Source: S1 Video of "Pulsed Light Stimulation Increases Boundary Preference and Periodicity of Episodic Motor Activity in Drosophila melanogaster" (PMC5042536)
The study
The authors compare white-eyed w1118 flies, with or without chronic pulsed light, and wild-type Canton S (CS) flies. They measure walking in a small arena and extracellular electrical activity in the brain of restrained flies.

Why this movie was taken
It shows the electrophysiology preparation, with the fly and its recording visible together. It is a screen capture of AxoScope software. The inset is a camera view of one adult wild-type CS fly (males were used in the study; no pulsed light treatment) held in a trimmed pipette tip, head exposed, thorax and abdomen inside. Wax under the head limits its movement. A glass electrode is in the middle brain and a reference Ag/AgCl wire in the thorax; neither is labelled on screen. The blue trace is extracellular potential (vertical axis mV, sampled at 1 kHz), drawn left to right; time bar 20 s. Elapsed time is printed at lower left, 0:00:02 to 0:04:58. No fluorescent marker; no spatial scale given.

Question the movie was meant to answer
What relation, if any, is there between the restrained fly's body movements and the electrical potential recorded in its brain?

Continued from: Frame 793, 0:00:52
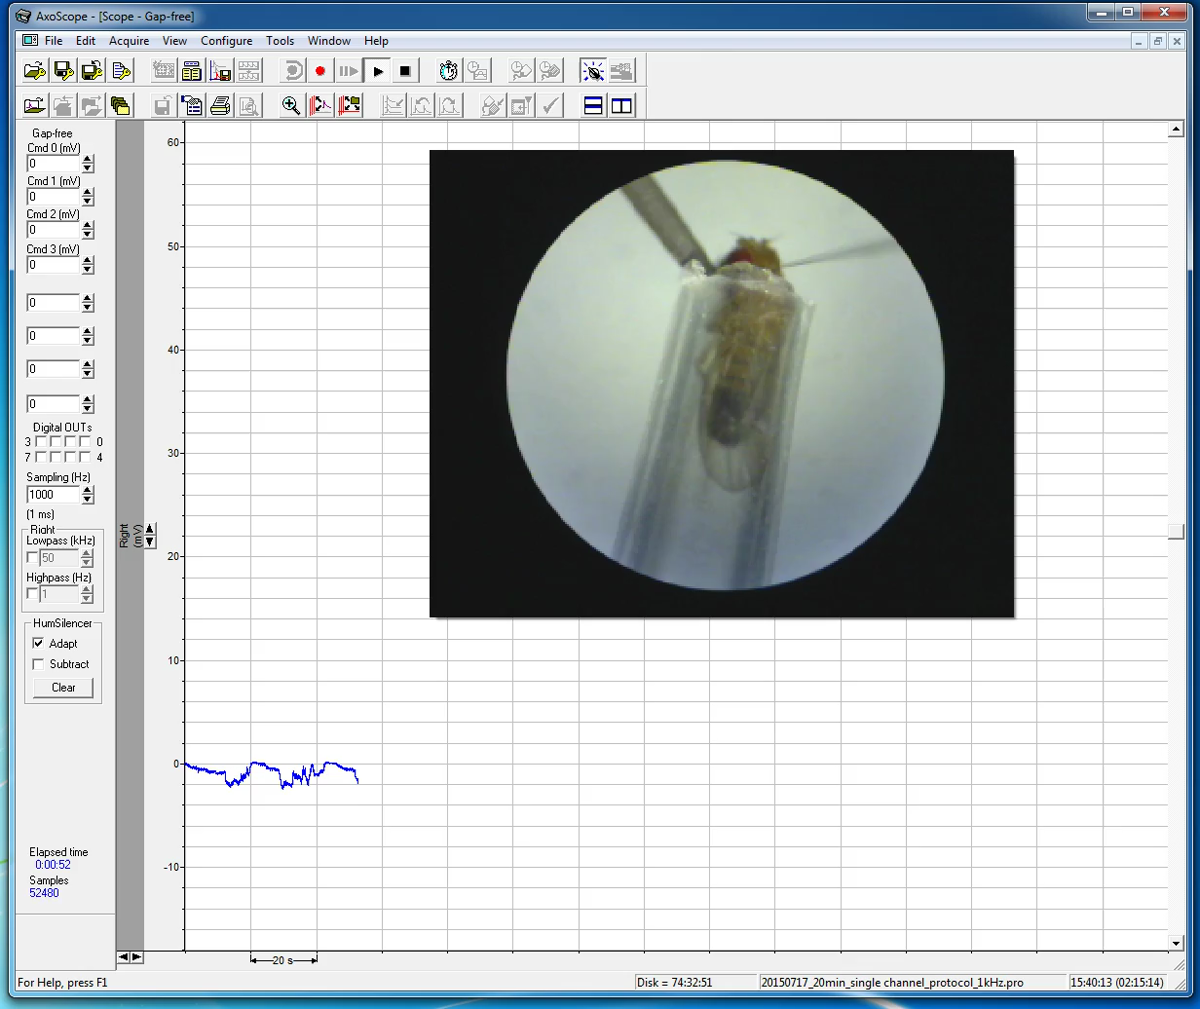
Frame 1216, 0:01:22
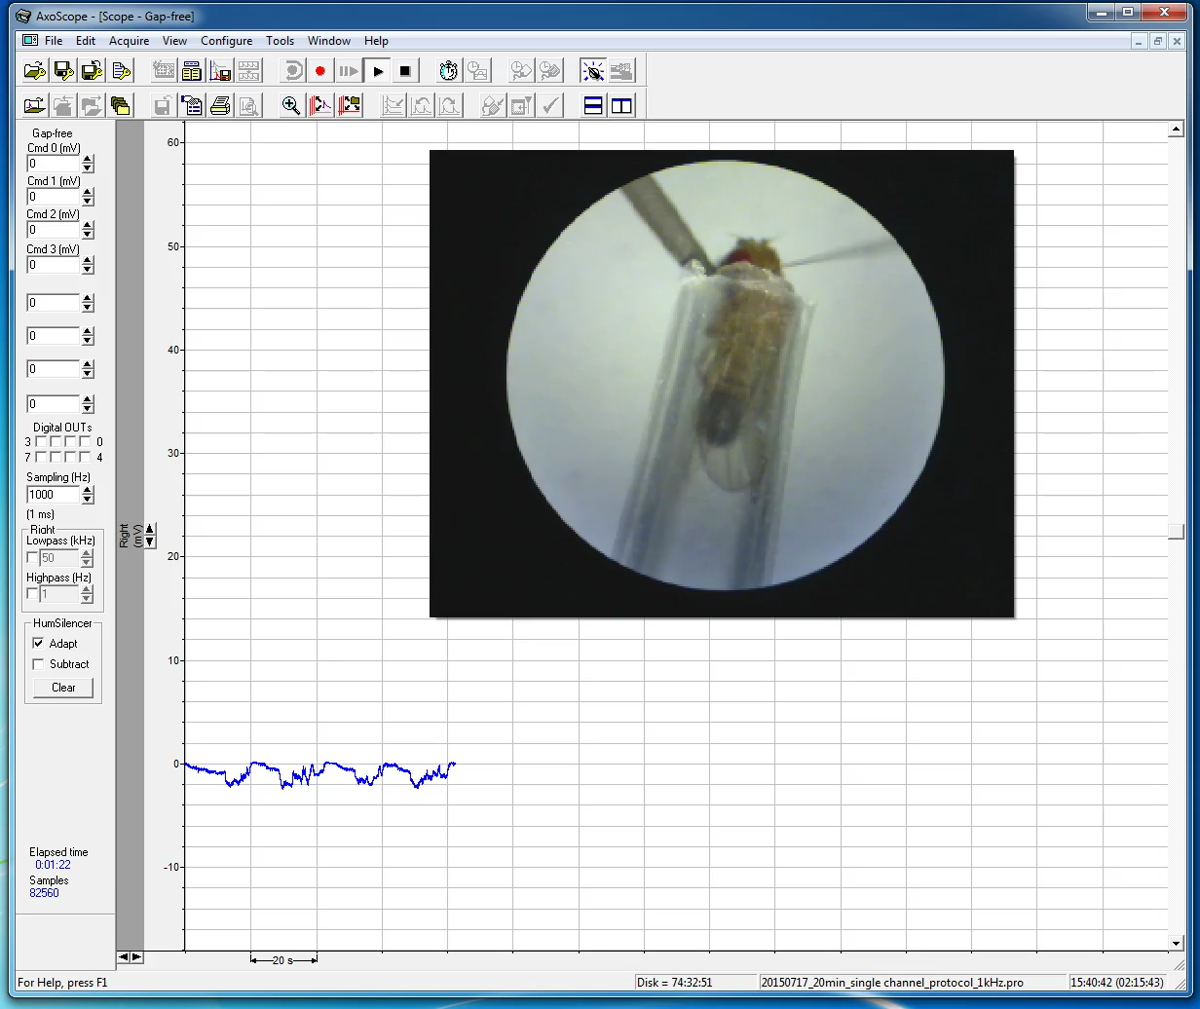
The fly completes its third active episode and runs through a fourth, and the body moves throughout both, so movement and potential look like one recurring cycle of roughly 15–25 s. After the 52 s drop the potential stays jagged between about −1 and −2 mV while the abdomen bends and straightens, until both quieten near 61 s. The fly then rests: abdomen and legs hold still as the potential sags smoothly to about −0.6 mV. Near 69 s the potential falls, reaching about −2 mV at 70 s. Small movement starts in the same view; the abdomen then shifts and straightens and a leg bends at the flank, with movement continuing almost without a break until the potential is back at 0 near 81 s. The head capsule stays fixed.

The abdominal swings in the fourth bout are smaller than in the third, yet the potential falls as far, so its depth does not simply track displacement. A circuit that switches between quiet and active states could produce this, as could periodic muscle drive. The repeated return to 0 argues against lasting electrode displacement, but not against transient tugging or thoracic muscle potentials.

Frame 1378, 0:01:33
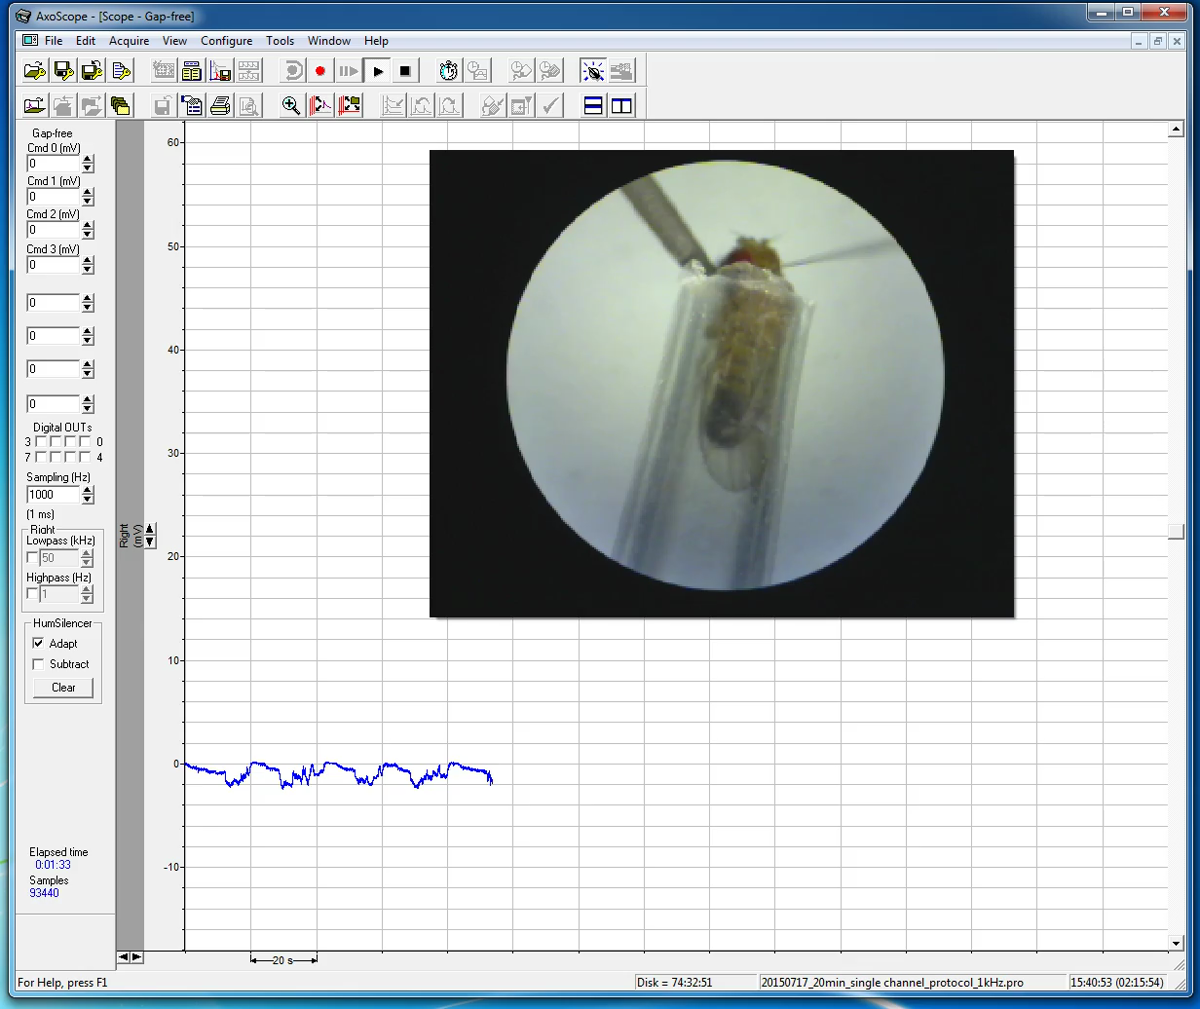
The fly ends about 11 s of rest and starts a fifth active episode, with abdomen and brain potential changing together again. From 81 to 92 s the abdomen and wings hold their posture while the potential slides smoothly from 0 to about −0.7 mV, dipping to −1 mV just at the end. By 93 s the abdomen has lengthened and straightened, its tip swinging back over the wings, and the potential has reached about −1.5 mV; the head stays fixed.

This repeats the 52 s event, down to the type of movement, so abdominal extension, or legs pushing the body, probably belongs to a recurring motor program. The drops now recur roughly every 16–23 s. The slow sag again develops in a still body, so it may reflect a gradual build-up of neural activity or ionic change before a circuit switches state. The first small dip is seen while the body is still, but it is barely larger than the trace's own wobble, so the order, and any contribution from thoracic muscle or electrode pull, remains unresolved.

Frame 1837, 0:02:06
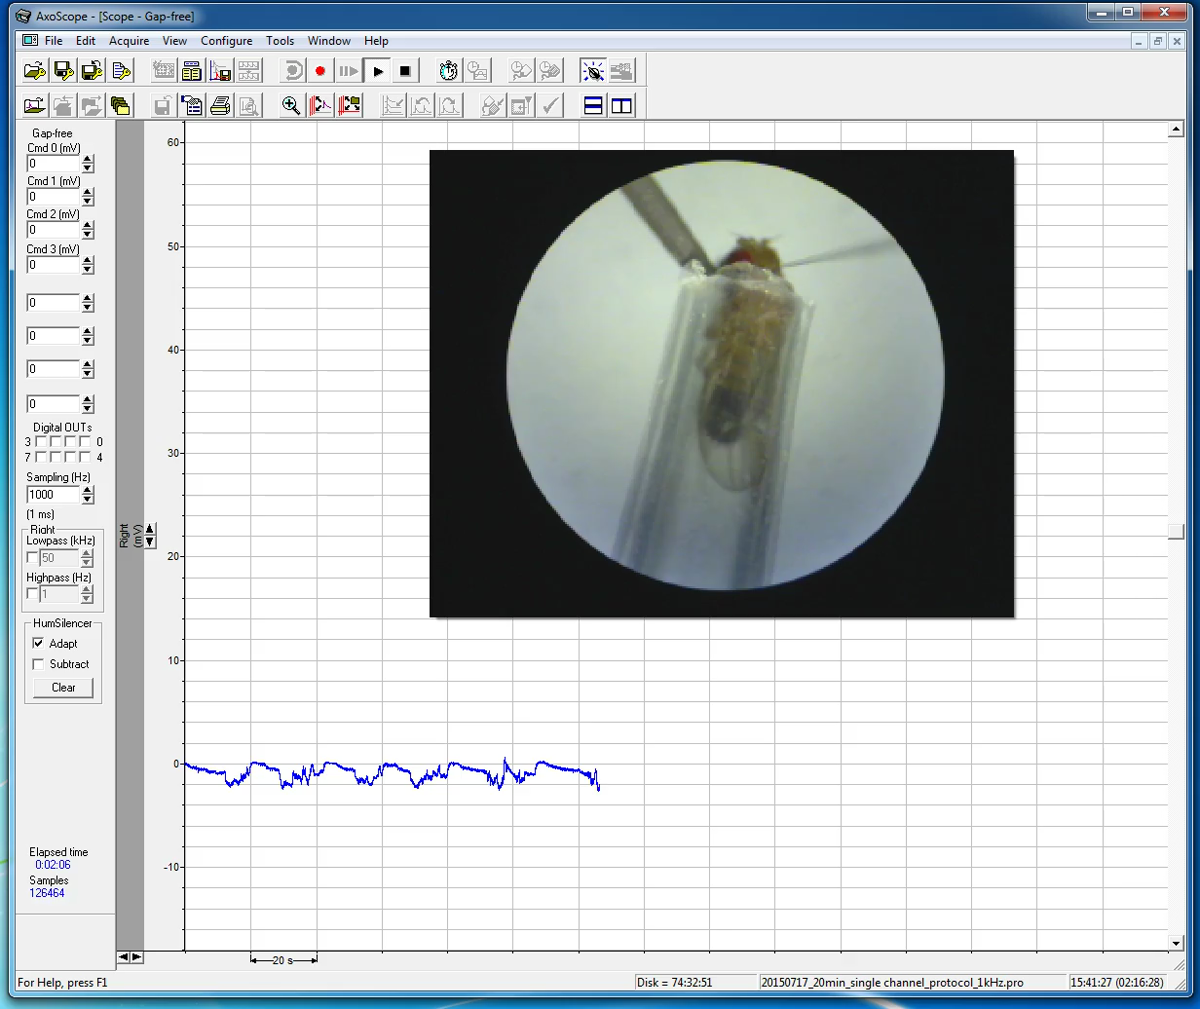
The fly finishes its fifth active episode, rests through a longer quiet phase and enters a sixth, again with body and brain potential changing together. After the 93 s drop the potential stays jagged while the abdomen repeatedly bends and straightens, and the antennae move between 100 and 104 s. Near 97 s a brief upward deflection just passes 0 mV as the abdomen, held short for under a second, lengthens again; a pause in drive, a muscle burst or an electrode tug could all produce it. From 106 to 107 s the fly keeps a bent, shortened abdomen without moving and the potential stays near −1 mV; both release together as the trace returns to 0.

Abdomen and wings then hold still until about 123.5 s while the potential sags, wobbling to below −1 mV in the last two seconds. Movement is first seen at 124 s, with the potential near −1.6 mV; by 126 s it has plunged to about −2.5 mV and the abdomen has straightened. Electrical unrest thus slightly precedes visible movement, though unseen leg effort could explain it.

The gap since the last drop is roughly 32 s, so the earlier 16–23 s estimate was too narrow: the switching is repetitive but not clock-like.

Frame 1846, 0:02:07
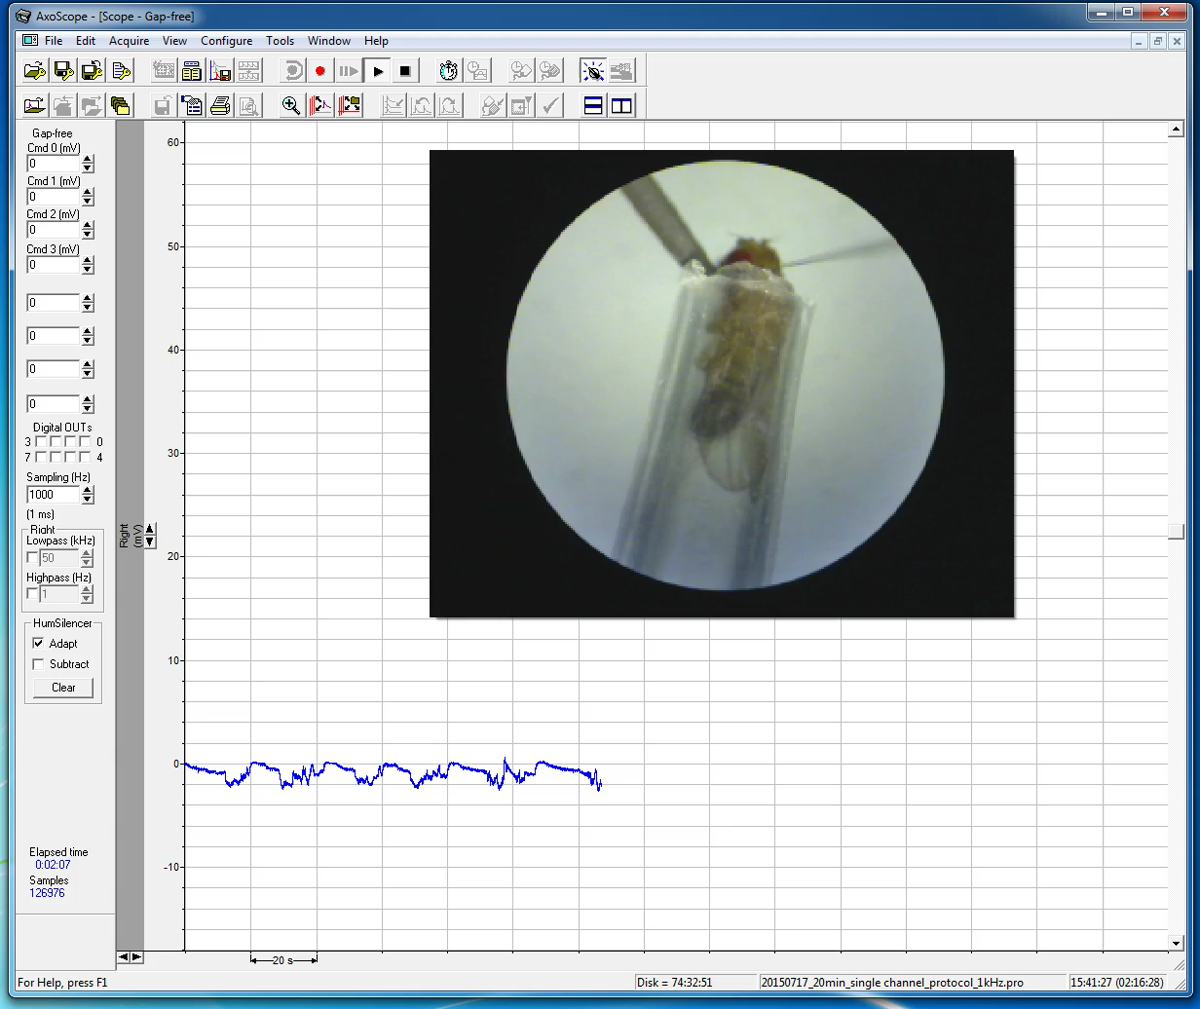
The fly is in the vigorous early part of its sixth active episode, and its abdomen reverses posture within about half a second (512 samples). The straight, extended abdomen shortens and swings its tip toward one wall of the tube, while the head stays fixed. That speed points to active muscle, either abdominal muscles contracting more strongly on one side or legs pushing the body; the view does not separate them.

The brain potential stays in its low, jagged state, near −2 mV, with only a small wobble. One negative state therefore spans two opposite postures, so the potential seems to follow whether the fly is active rather than where its abdomen lies. A pull on an electrode that simply tracks abdominal position becomes less likely, though thoracic muscle currents or leg-driven tugging remain possible.

Extension at the drops, which I treated as a recurring program, may be just one phase of rapid back-and-forth movement caught by sparse views.

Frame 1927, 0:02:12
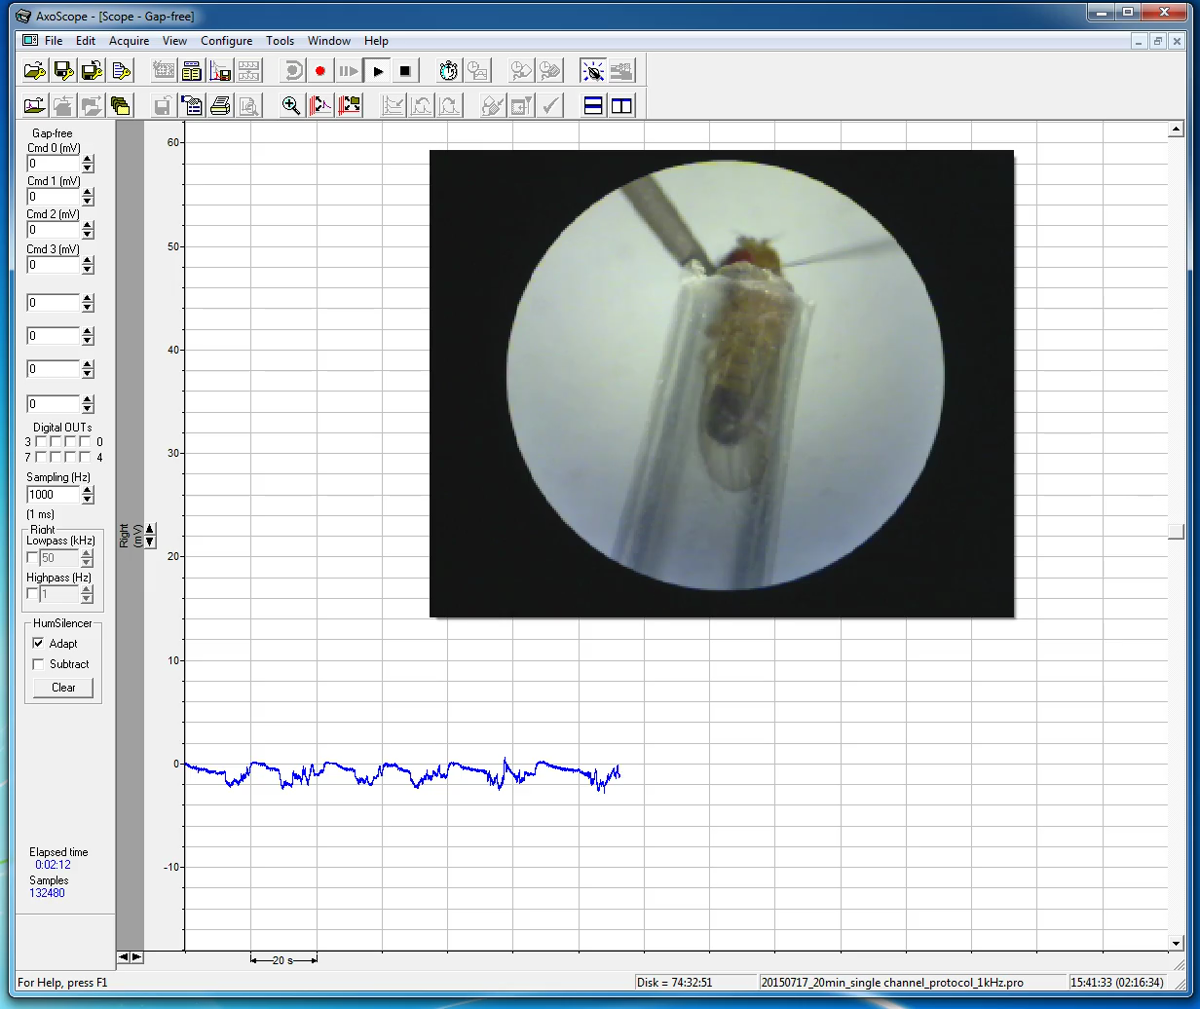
The fly makes one more fast postural reversal and then keeps working its legs and abdomen through the rest of the interval, while its electrical episode continues. The abdomen stays bent toward the tube wall until about 128 s, then straightens within about a second as its tip swings back over the wings; the antennae move at the same time, although the head capsule stays fixed. From 129 to 132 s the abdomen makes smaller shifts around the straight posture and probable hind legs change position at the flank and beside the wings. This second reversal supports the earlier suspicion that extension is one phase of back-and-forth movement.

The potential climbs jaggedly from about −2 to between −0.5 and −1 mV, with a brief rise close to 0 just before 132 s. That rise resembles the 97 s deflection but accompanies no large abdominal swing, so it does not require one.

Movement has shifted from large abdominal swings toward legs while the potential has become shallower. Brain activity, sensory return or currents from different thoracic muscles could all change in that way.

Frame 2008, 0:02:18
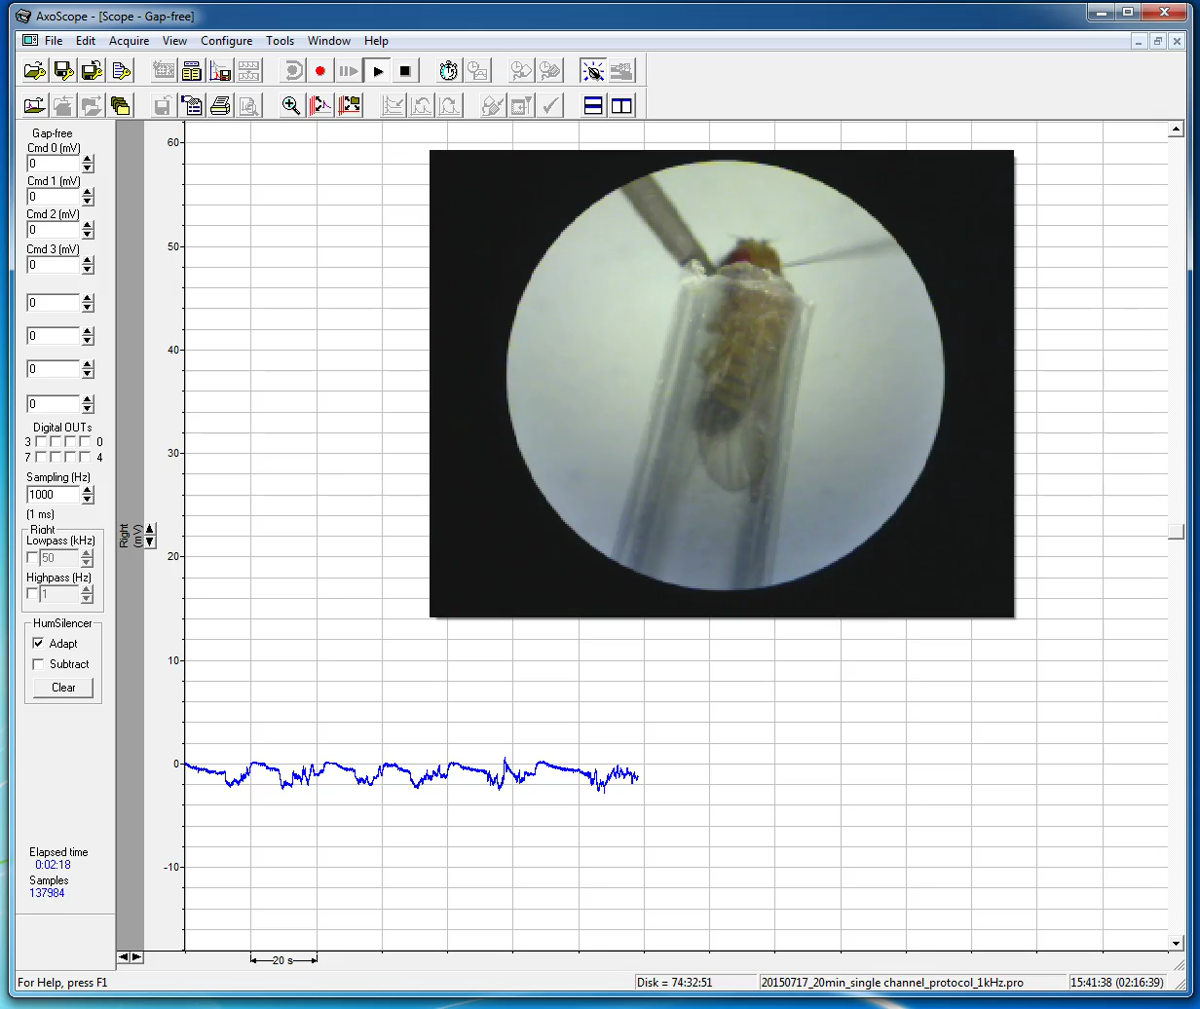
The fly is still in its sixth active episode, and leg effort now fills the interval while its abdomen stays nearly straight. From 132 to about 136 s thin processes, probably hind legs, change position beside and beyond the wings, and a leg-like bulge appears at the flank. By 137 s the abdomen begins to shorten, and by 138 s it has swung toward the tube wall with its bands exposed. The head capsule stays fixed, but the antennae move near 133 and 137 s.

The brain potential remains jagged throughout, mostly between −0.5 and −2 mV, with no distinct lasting step marking the abdominal swing. Sustained motor drive that reaches legs, antennae and abdomen at different times could explain this, as could sensory return or thoracic muscle currents.

Different body parts thus move within one electrical state, which supports a link to overall activity rather than abdominal position.

